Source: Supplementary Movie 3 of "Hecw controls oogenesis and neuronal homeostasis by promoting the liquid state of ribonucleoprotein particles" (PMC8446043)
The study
The authors study Hecw, a Drosophila ubiquitin ligase, in the ovary and in neurons. Part of the work examines ribonucleoprotein (RNP) granules, which are membrane-less particles of RNA and protein, in egg chambers of flies with and without Hecw.

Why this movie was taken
It belongs to the basic description of RNP granules in the normal condition. Egg chambers from 3-day-old wild-type females carrying Me31B::GFP, a marker of RNP granules, were dissected and filmed live in oil on a spinning-disk confocal (40x objective). No drug or bleaching is mentioned for this movie. The GFP signal is shown in grey. A small red box marks a region that is enlarged in the inset at upper right, in false colour (dark blue background, green to yellow for brighter signal). The methods give one frame every 10 s, for at most 30 min, for live imaging; the interval is not printed on this movie. No clock or scale bar is visible.

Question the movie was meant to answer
How do Me31B::GFP particles in a wild-type egg chamber look and behave over time, particularly those in the boxed region?

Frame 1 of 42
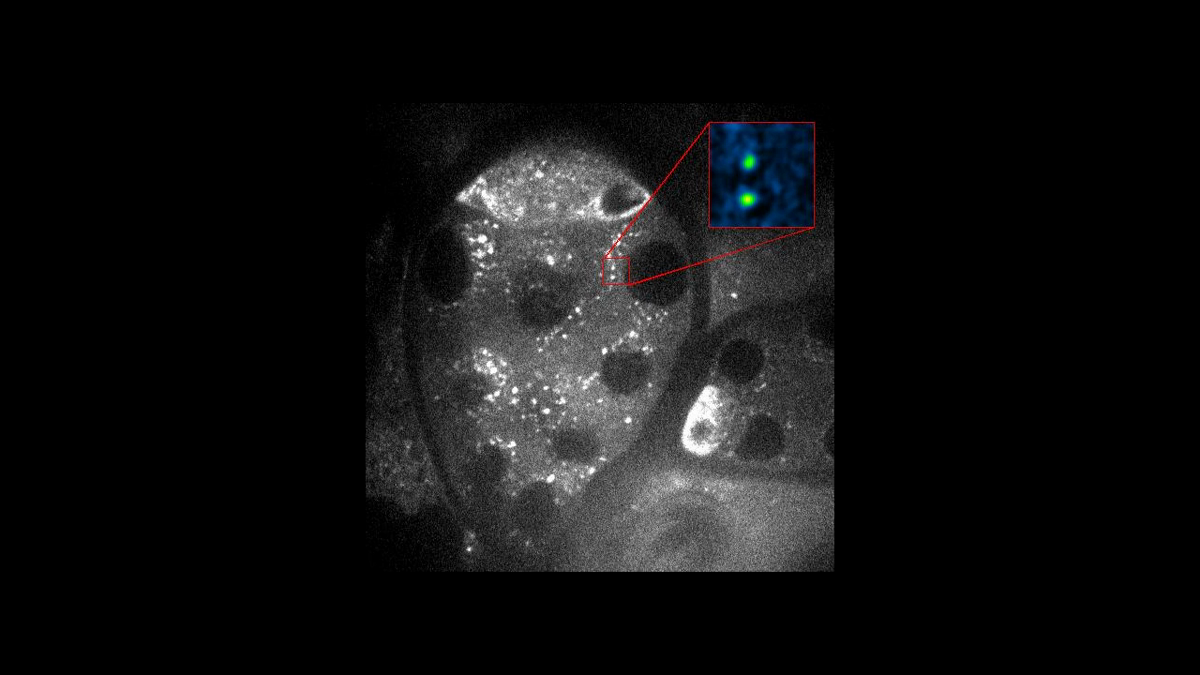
This is a germline cyst in which nurse cells make RNA and protein for one oocyte, all sharing cytoplasm through ring canals and wrapped by follicle cells. Me31B, the fly DDX6-type RNA helicase, binds maternal mRNAs and helps keep them translationally silent. In other work, its granules form by condensation of RNA and protein, can exchange material and fuse, and are carried by microtubule motors and cytoplasmic flow. The movie asks how these particles behave in normal tissue, as a reference for ovaries lacking Hecw.

The oocyte caps the posterior end, and its nucleus, which excludes Me31B::GFP, already sits in an anterior corner, so this is probably about stage 8. Me31B is enriched in the oocyte, most of all in its two anterior corners and in a cup around that nucleus, whereas the middle of the anterior margin is no richer than the interior. P bodies are known to favour the anterior margin, especially the dorso-anterior corner (PMC7733668). The neighbouring, younger chamber shows an even stronger concentration in its small oocyte, consistent with early delivery from nurse cells. Nurse cells hold a diffuse Me31B pool plus many discrete granules of varied size, clustered near their dark nuclei and strung along probable cell borders. The boxed region contains two compact, roughly round granules beside a nurse-cell nucleus, clearly separate for now. Their roundness fits liquid-like condensates, but they are close to the resolution limit, so only their behaviour over time can test that.

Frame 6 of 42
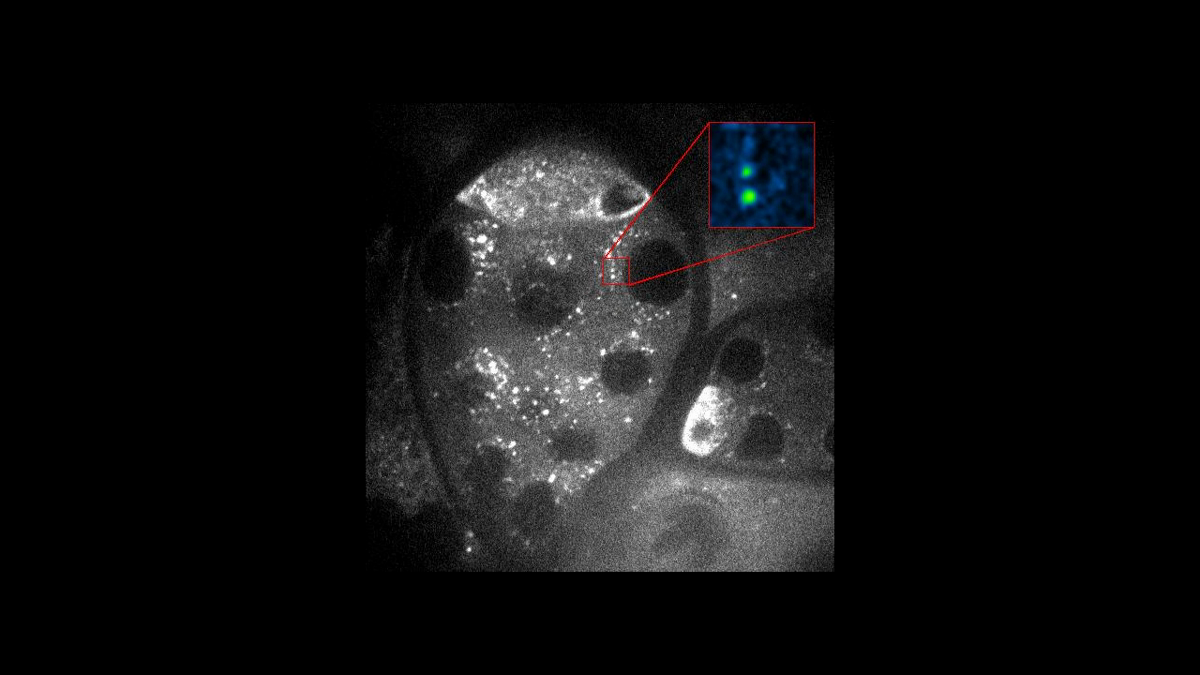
The two boxed granules have drawn closer in the nurse-cell cytoplasm, closing about a third of the distance between their centres while staying separate. The one nearer the oocyte made most of the move, by less than about one granule diameter, and now looks smaller and dimmer; its partner looks broader but has a less intense core. With a dark gap still between them, this is probably drift in focus rather than Me31B passing from one to the other.

The movie holds each acquired image for several frames, and this is only the second image, so at one image per 10 s the step took about 10 s. If the granules are roughly a micrometre across, the net speed is near 0.1 µm per second. That is similar to the roughly 0.14 µm per second at which dynein-driven microtubules and cytoplasm move through stage 9 ring canals (PMC8896832). Slow local flow, brief motor steps and jostling in a crowded cytoplasm are therefore all possible.

Elsewhere, granules beside other nurse-cell nuclei have changed arrangement, whereas nuclei and the Me31B-rich oocyte margin hold their places. The granules are therefore moving within their cells, not being carried by drift of the whole chamber.

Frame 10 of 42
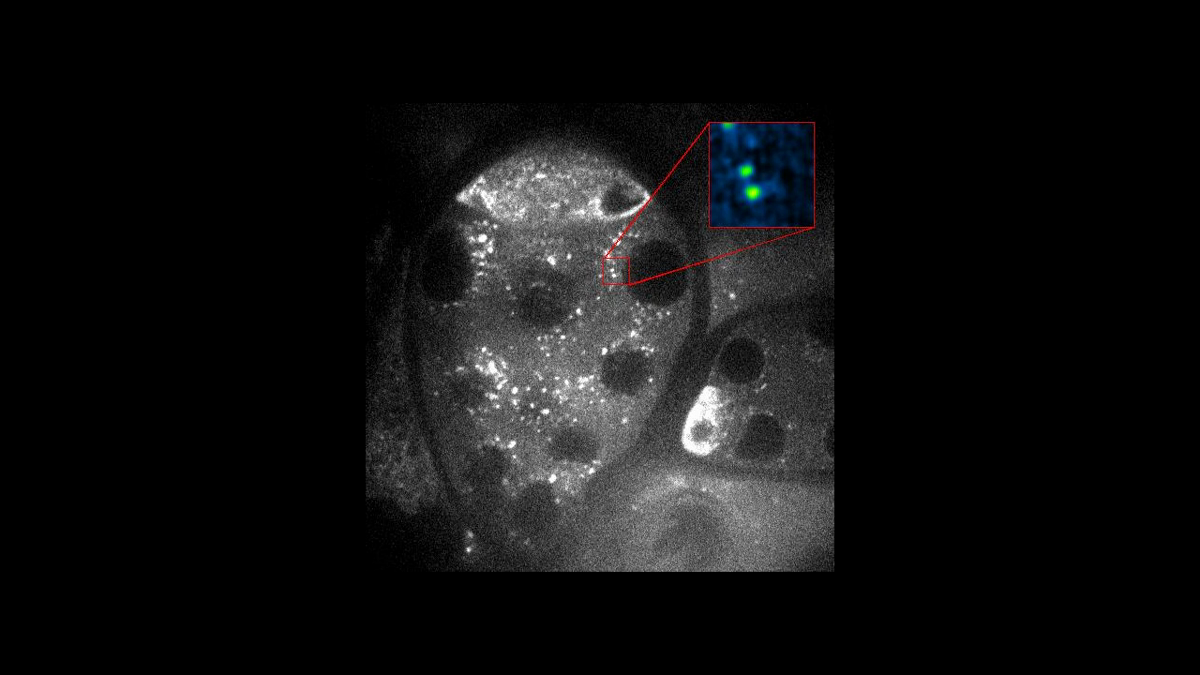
The two boxed granules stay paired but unfused, and their approach has slowed: the gap between centres shrinks by only about a tenth over this interval (roughly 10 s if acquired images are 10 s apart). This time the granule farther from the oocyte moves, by about two-fifths of its diameter, toward its partner and about equally toward the nurse-cell nucleus, so the pair's axis tilts, while its partner stays almost still. Such small steps, taken in turn by each granule, fit jostling in crowded cytoplasm better than a shared flow or steady motor transport, though a loose tether to cytoskeleton or endoplasmic reticulum could also keep them close.

The oocyte-side granule has regained size and brightness while its partner's core also brightened. That supports the earlier reading of focus change and argues against Me31B passing from one to the other.

Another granule now appears at the box's oocyte-facing edge, and those below the same nucleus have rearranged, while the nucleus and oocyte margin hold still. The local granule population is therefore mobile, but proximity alone has not produced fusion.

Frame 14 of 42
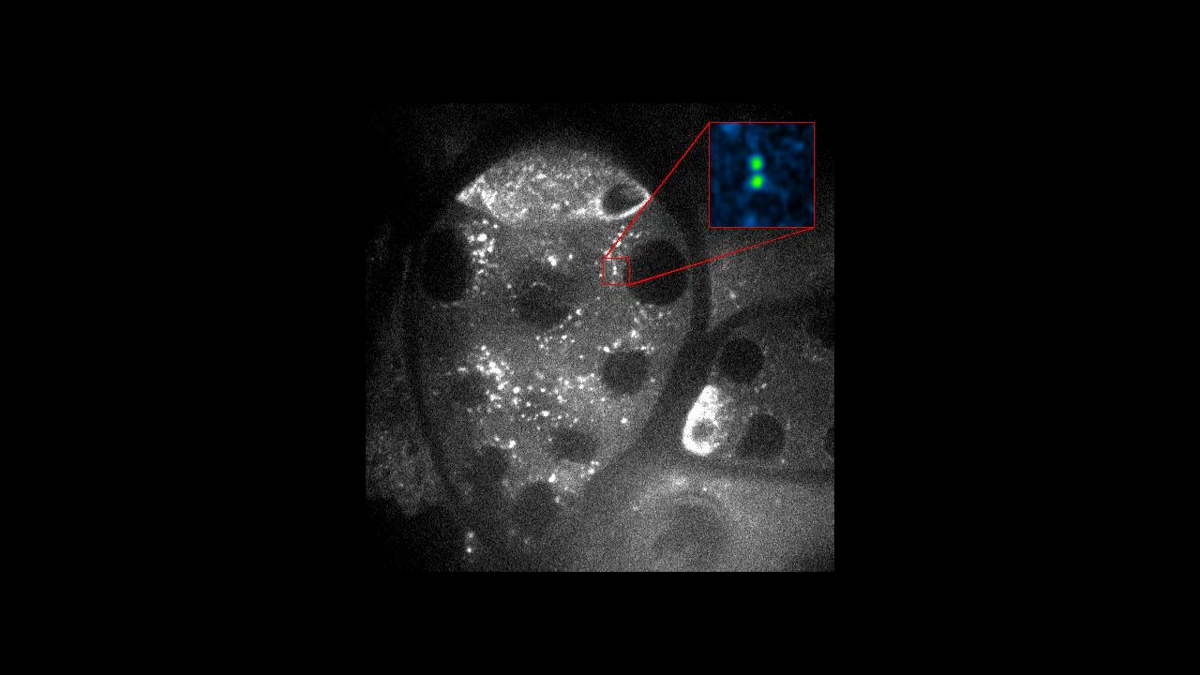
The two boxed granules now move together: over this interval (about 10 s if acquired images are 10 s apart) each shifts by a little less than its own diameter. The farther granule goes mostly toward the oocyte, while the oocyte-side one goes toward the oocyte and somewhat more toward the nurse-cell nucleus. The nucleus stays put, so the surrounding cytoplasm or a shared cytoskeletal support is probably carrying the pair. In other work, gliding microtubules stir nurse-cell contents in this way (PMC8896832). This tempers my earlier preference for independent jostling; a local flow or common tether now fits at least as well, and one net step toward the oocyte does not establish directed delivery.

Their paths differ, so the centre-to-centre gap also shrinks by about a fifth and the granules lie almost edge to edge. A dip in Me31B signal still separates two round bodies, and the weak signal between them is no more than overlapping blur would give. They are probably close to contact, but have not visibly coalesced. Beside other nurse-cell nuclei, granules keep rearranging, so motion remains local.

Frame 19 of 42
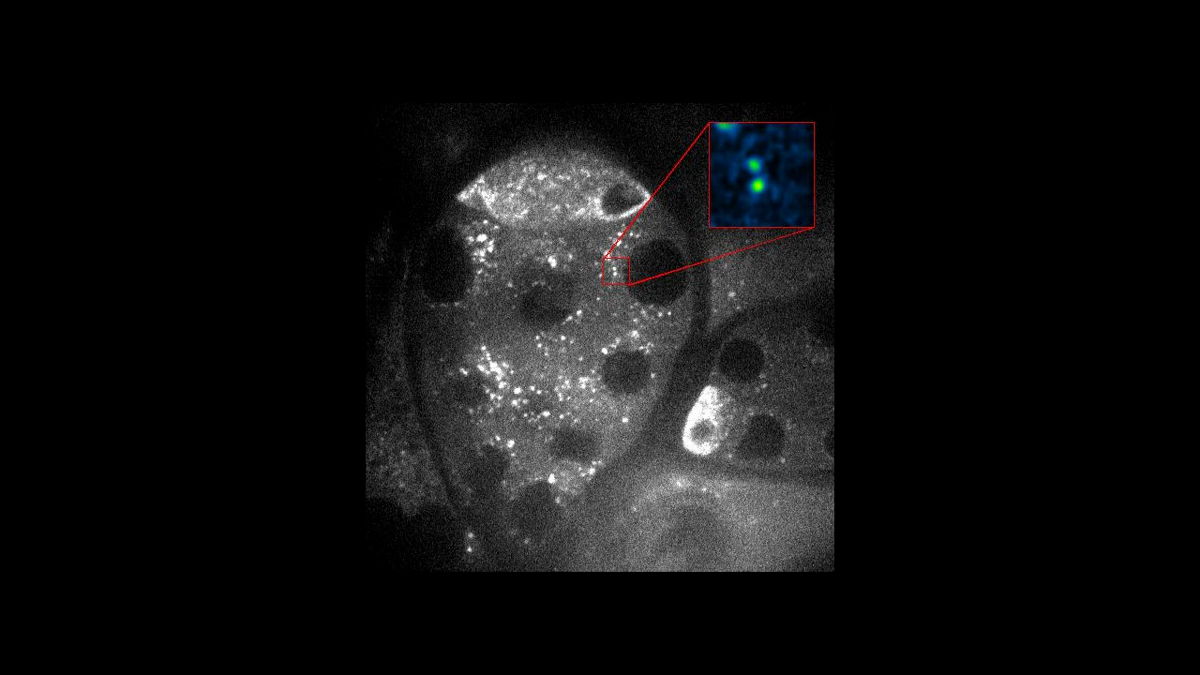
The two boxed granules move apart again instead of fusing. Their centre-to-centre gap widens by about 15%, undoing a little over half of the previous approach (about 10 s here if acquired images are 10 s apart). The granule farther from the oocyte does most of this, stepping back from the oocyte by about a third of its diameter, while its partner shifts slightly away from the nurse-cell nucleus. The shared move toward the oocyte was therefore not sustained, which weakens steady flow or directed delivery as its cause. Back-and-forth motion in crowded cytoplasm, perhaps within a loose tether, now fits better.

Both bodies stay compact and round, so near-contact probably did not begin a merger. Granules can resist coalescence through surface properties or internal stiffness, but these two may also never have touched, since they could lie at different depths. The oocyte-side granule dims as its partner brightens; a focus change could explain this without Me31B exchange. Another granule has moved or come into focus at the box's oocyte-facing edge.

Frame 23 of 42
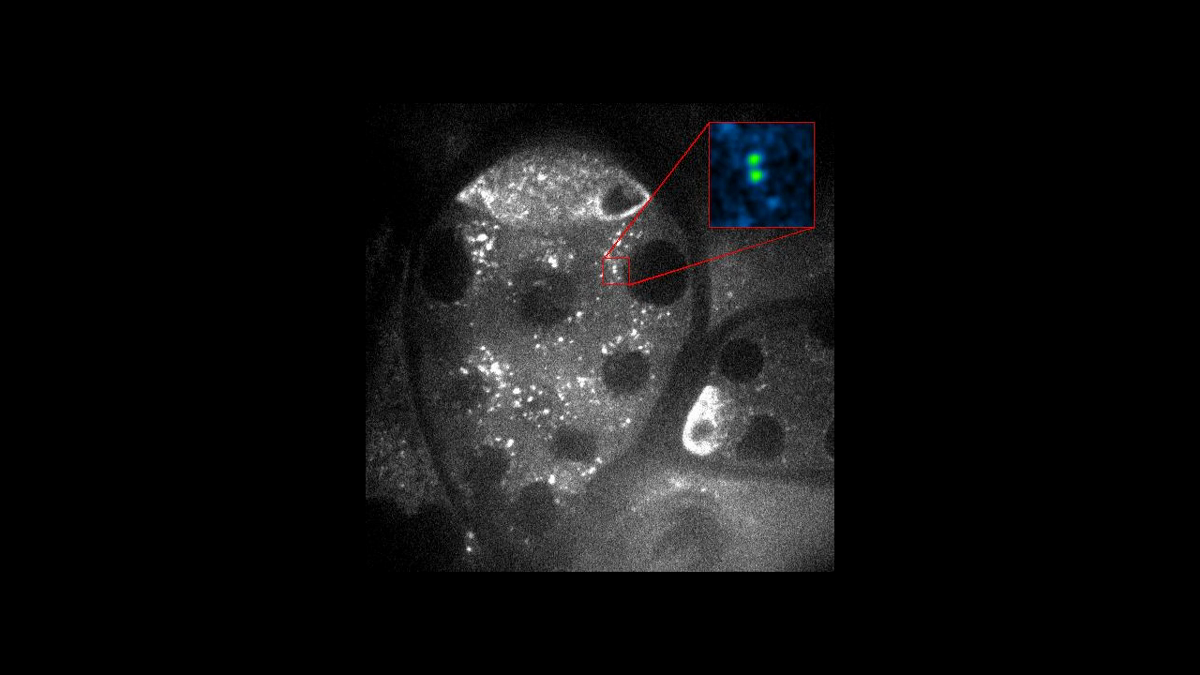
The two boxed granules close up again, so their separation was only temporary. Both shift toward the oocyte, the farther one by about two-thirds of its diameter and its partner by about a third or slightly more, cutting the centre-to-centre gap by just over a fifth in about 10 s, if acquired images are 10 s apart. They now sit about a tenth closer than at the earlier near-contact, but a dip in Me31B signal still separates two round bodies, so they have not visibly fused.

Repeated approach and retreat, with the pair staying together, strengthens the case for a loose tether or a shared cytoplasmic pocket, possibly with weak adhesion between the granules. Local flow could still add the common oocyte-ward shift.

Their brightness has evened out, which focus changes could explain without Me31B exchange. The granule at the oocyte-facing edge has left the box or the focal plane, while a faint third granule appears on the side away from the oocyte, while both partners are still present. Granules beneath the same nucleus also rearrange while that nucleus stays put.

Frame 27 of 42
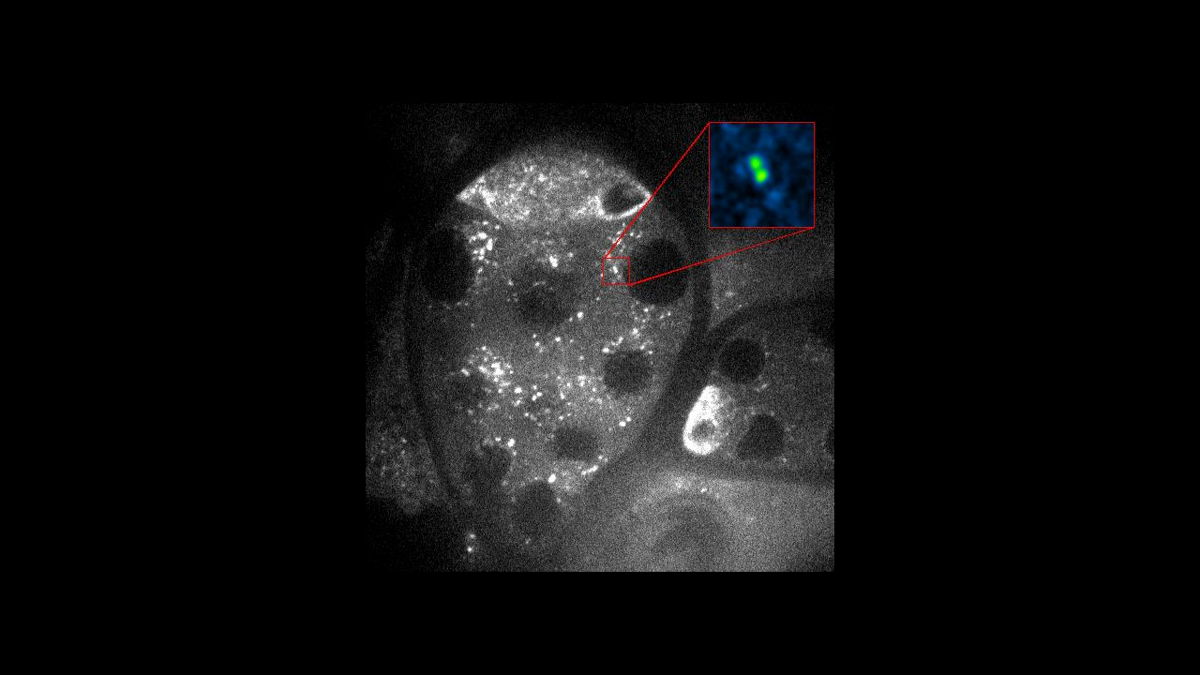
The two boxed granules reach their closest approach so far and now appear to touch, forming a dumbbell of Me31B rather than two separate bodies. The oocyte-side granule steps back from the oocyte by about a third of its diameter, and its partner shifts a little farther sideways toward the nurse-cell nucleus. The gap between centres shrinks by about 15% in about 10 s, if acquired images are 10 s apart, and the pair's axis tilts. With the two moving in different directions, local jostling fits better than shared flow.

Signal between the lobes rises to about three-quarters of their peaks, as expected if the surfaces have met and a neck is forming. That is only slightly more than the blur of two close granules would give, so the neck is suggested rather than shown, and granules at different depths could look the same. Two rounded lobes remain, so coalescence is not complete. If the neck thickens and the pair rounds up, that would support liquid-like fusion; another separation would favour transient contact. The partner's core brightens, which focus could explain. The faint third granule is still present and has moved a little toward the pair.

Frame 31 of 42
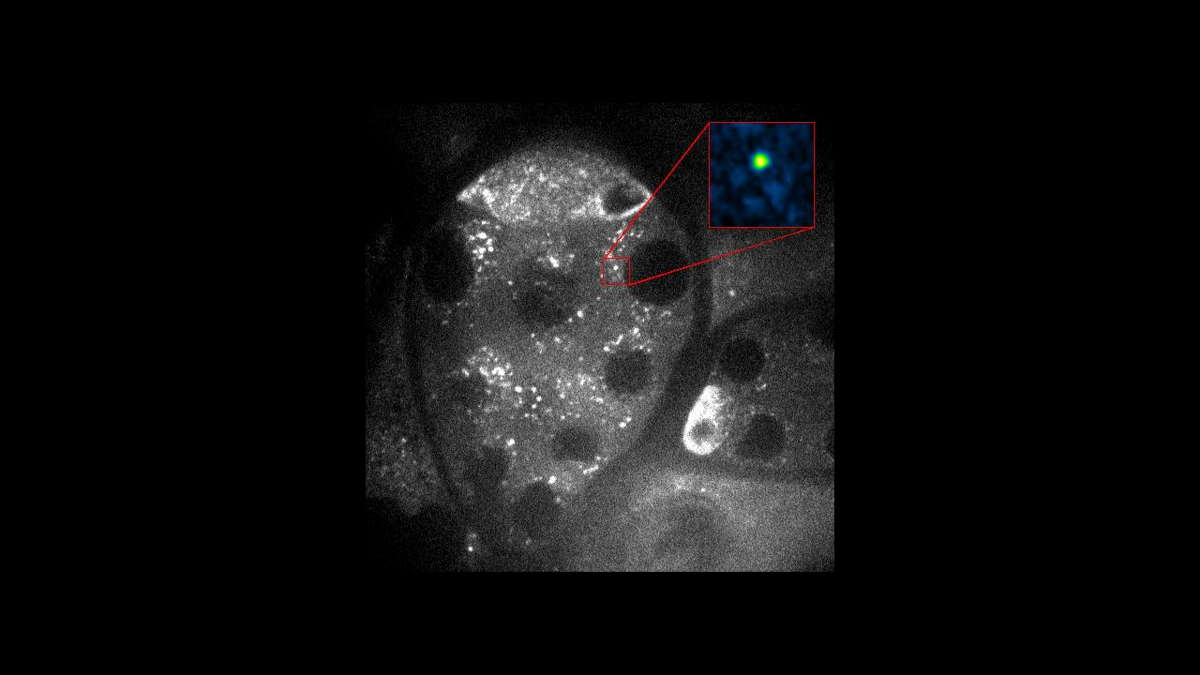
The two boxed granules have probably fused: within about 10 s, if acquired images are 10 s apart, the Me31B dumbbell has become one compact, round body, and no comparable second granule remains nearby. It holds roughly one and a half times the signal of either lobe, probably an underestimate because its core is clipped in the display, so a single lobe left behind after its partner sank out of focus is unlikely. It is hardly wider than a lobe, as expected near the resolution limit, since doubling a droplet's volume adds only about a quarter to its diameter.

Rounding up after contact is liquid-like behaviour, in which surface tension pulls joined droplets into a sphere. Small droplets relax quickly even when viscous, so the speed alone does not show how fluid the material is. This weakens my earlier suggestion that these granules resist coalescence; the earlier approaches probably fell short of real contact.

The product lies near the former oocyte-side lobe, not midway between the two, so it probably also drifted toward the oocyte, by no more than the pair moved in earlier steps. Two granules stacked in depth could still mimic fusion; persistence as a single bright, round body would argue against that. The nearby faint granule is now barely visible. Granules beneath the same nucleus keep rearranging while the nucleus stays put, so motion remains local.

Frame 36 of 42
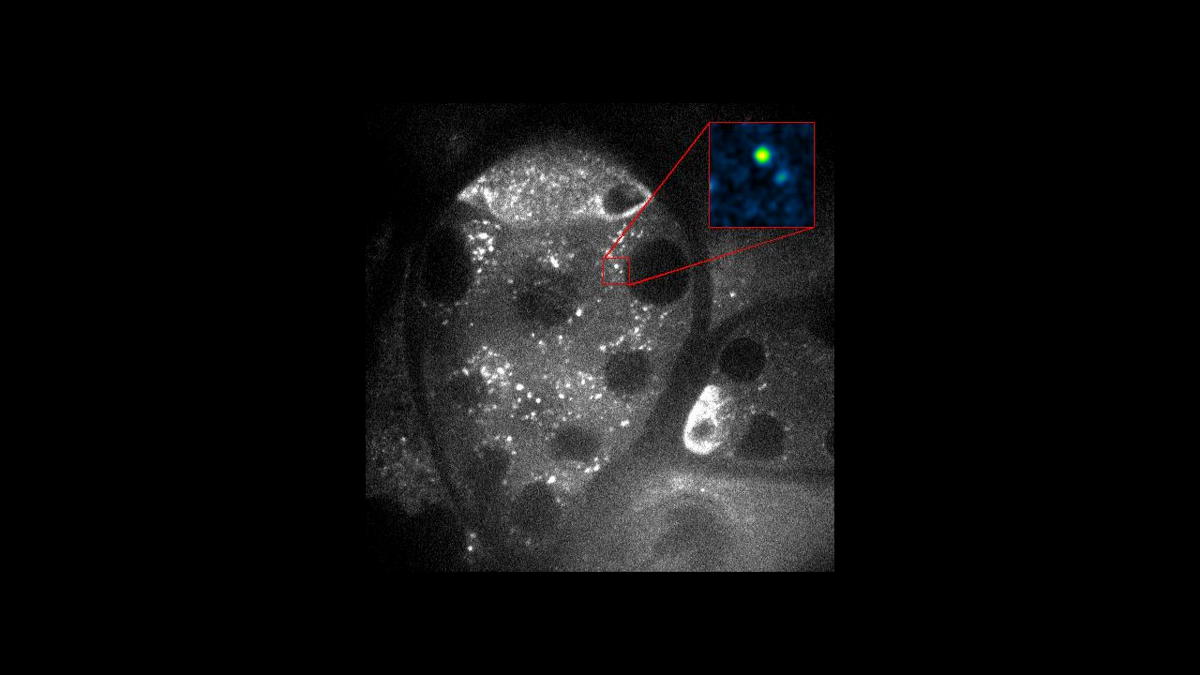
The body probably formed by fusion persists as one compact, round granule in the nurse-cell cytoplasm. Over about 10 s, if acquired images are 10 s apart, it keeps a bright Me31B core, loses its slight sideways bulge and drifts about a third of its diameter toward the oocyte. Staying single and round fits liquid-like coalescence, because surface tension would hold the merged droplet as a sphere. Before merging, the two granules shifted relative to each other by a third of a diameter or more in each image, so a pair merely stacked in depth should already look elongated.

The faint third granule now shows more clearly on the side facing the nurse-cell nucleus, a little under two diameters away. A weak spot can be followed to this place from images in which both partners were still present, drifting toward the oocyte and nearly lost in the previous image. It is therefore probably a separate small granule coming into better focus, not the old partner returning or a fragment shed by the merged body, which shows no obvious loss. Fusion remains likely but not proven in one focal plane.

Granules beneath the same nucleus have rearranged again, while the nucleus and the oocyte margin hold still.

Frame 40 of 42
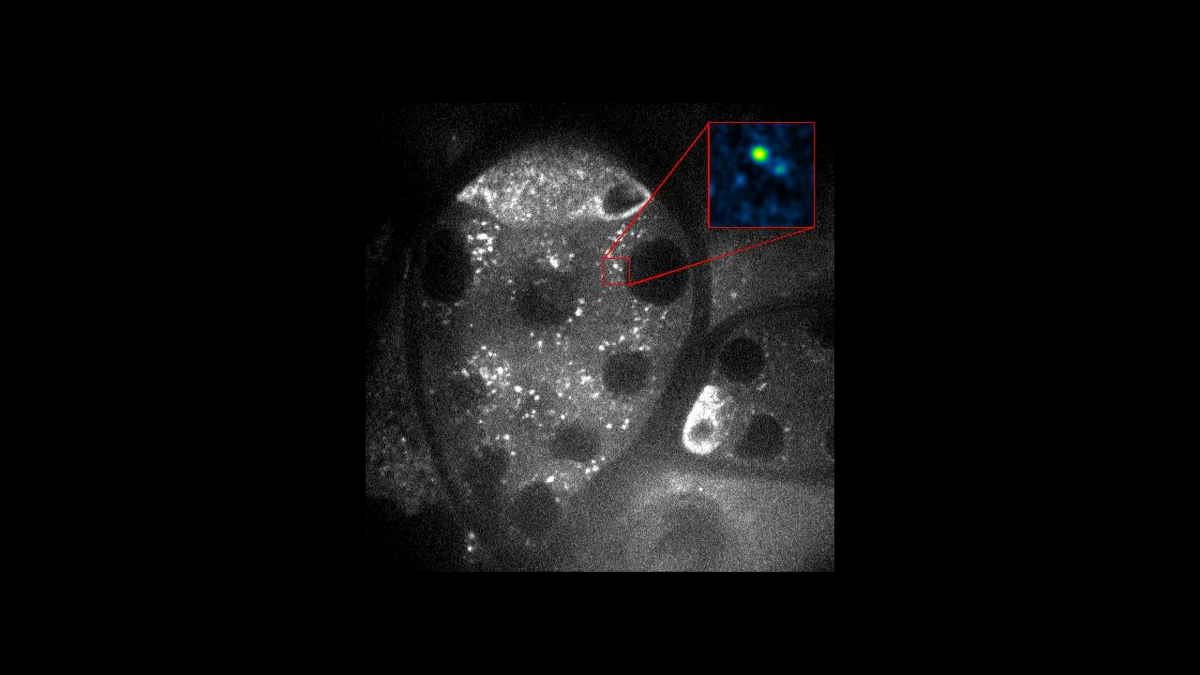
The merged granule remains one compact, round Me31B body with a bright core in a third successive image, about 20 s after it was first seen as one, if acquired images are 10 s apart. That is a short time, but the two granules had been shifting relative to each other in every image before they merged, so a stacked pair would probably have slid partly apart or looked elongated by now. Liquid-like fusion is still the best reading, though not proven in a single focal plane.

Its faint neighbour also persists and moves about half the bright granule's diameter toward the oocyte, while the merged body shifts only about a fifth, mostly away from the nurse-cell nucleus. Their centres are therefore roughly a tenth closer, and weak signal lies between them, but they remain separate. Having been followed toward the oocyte since before the merger, the neighbour is most likely a distinct small granule and not the old partner. Another faint one appears on the side away from the nucleus, probably from another depth; the merged body shows no clear loss that would suggest shedding.

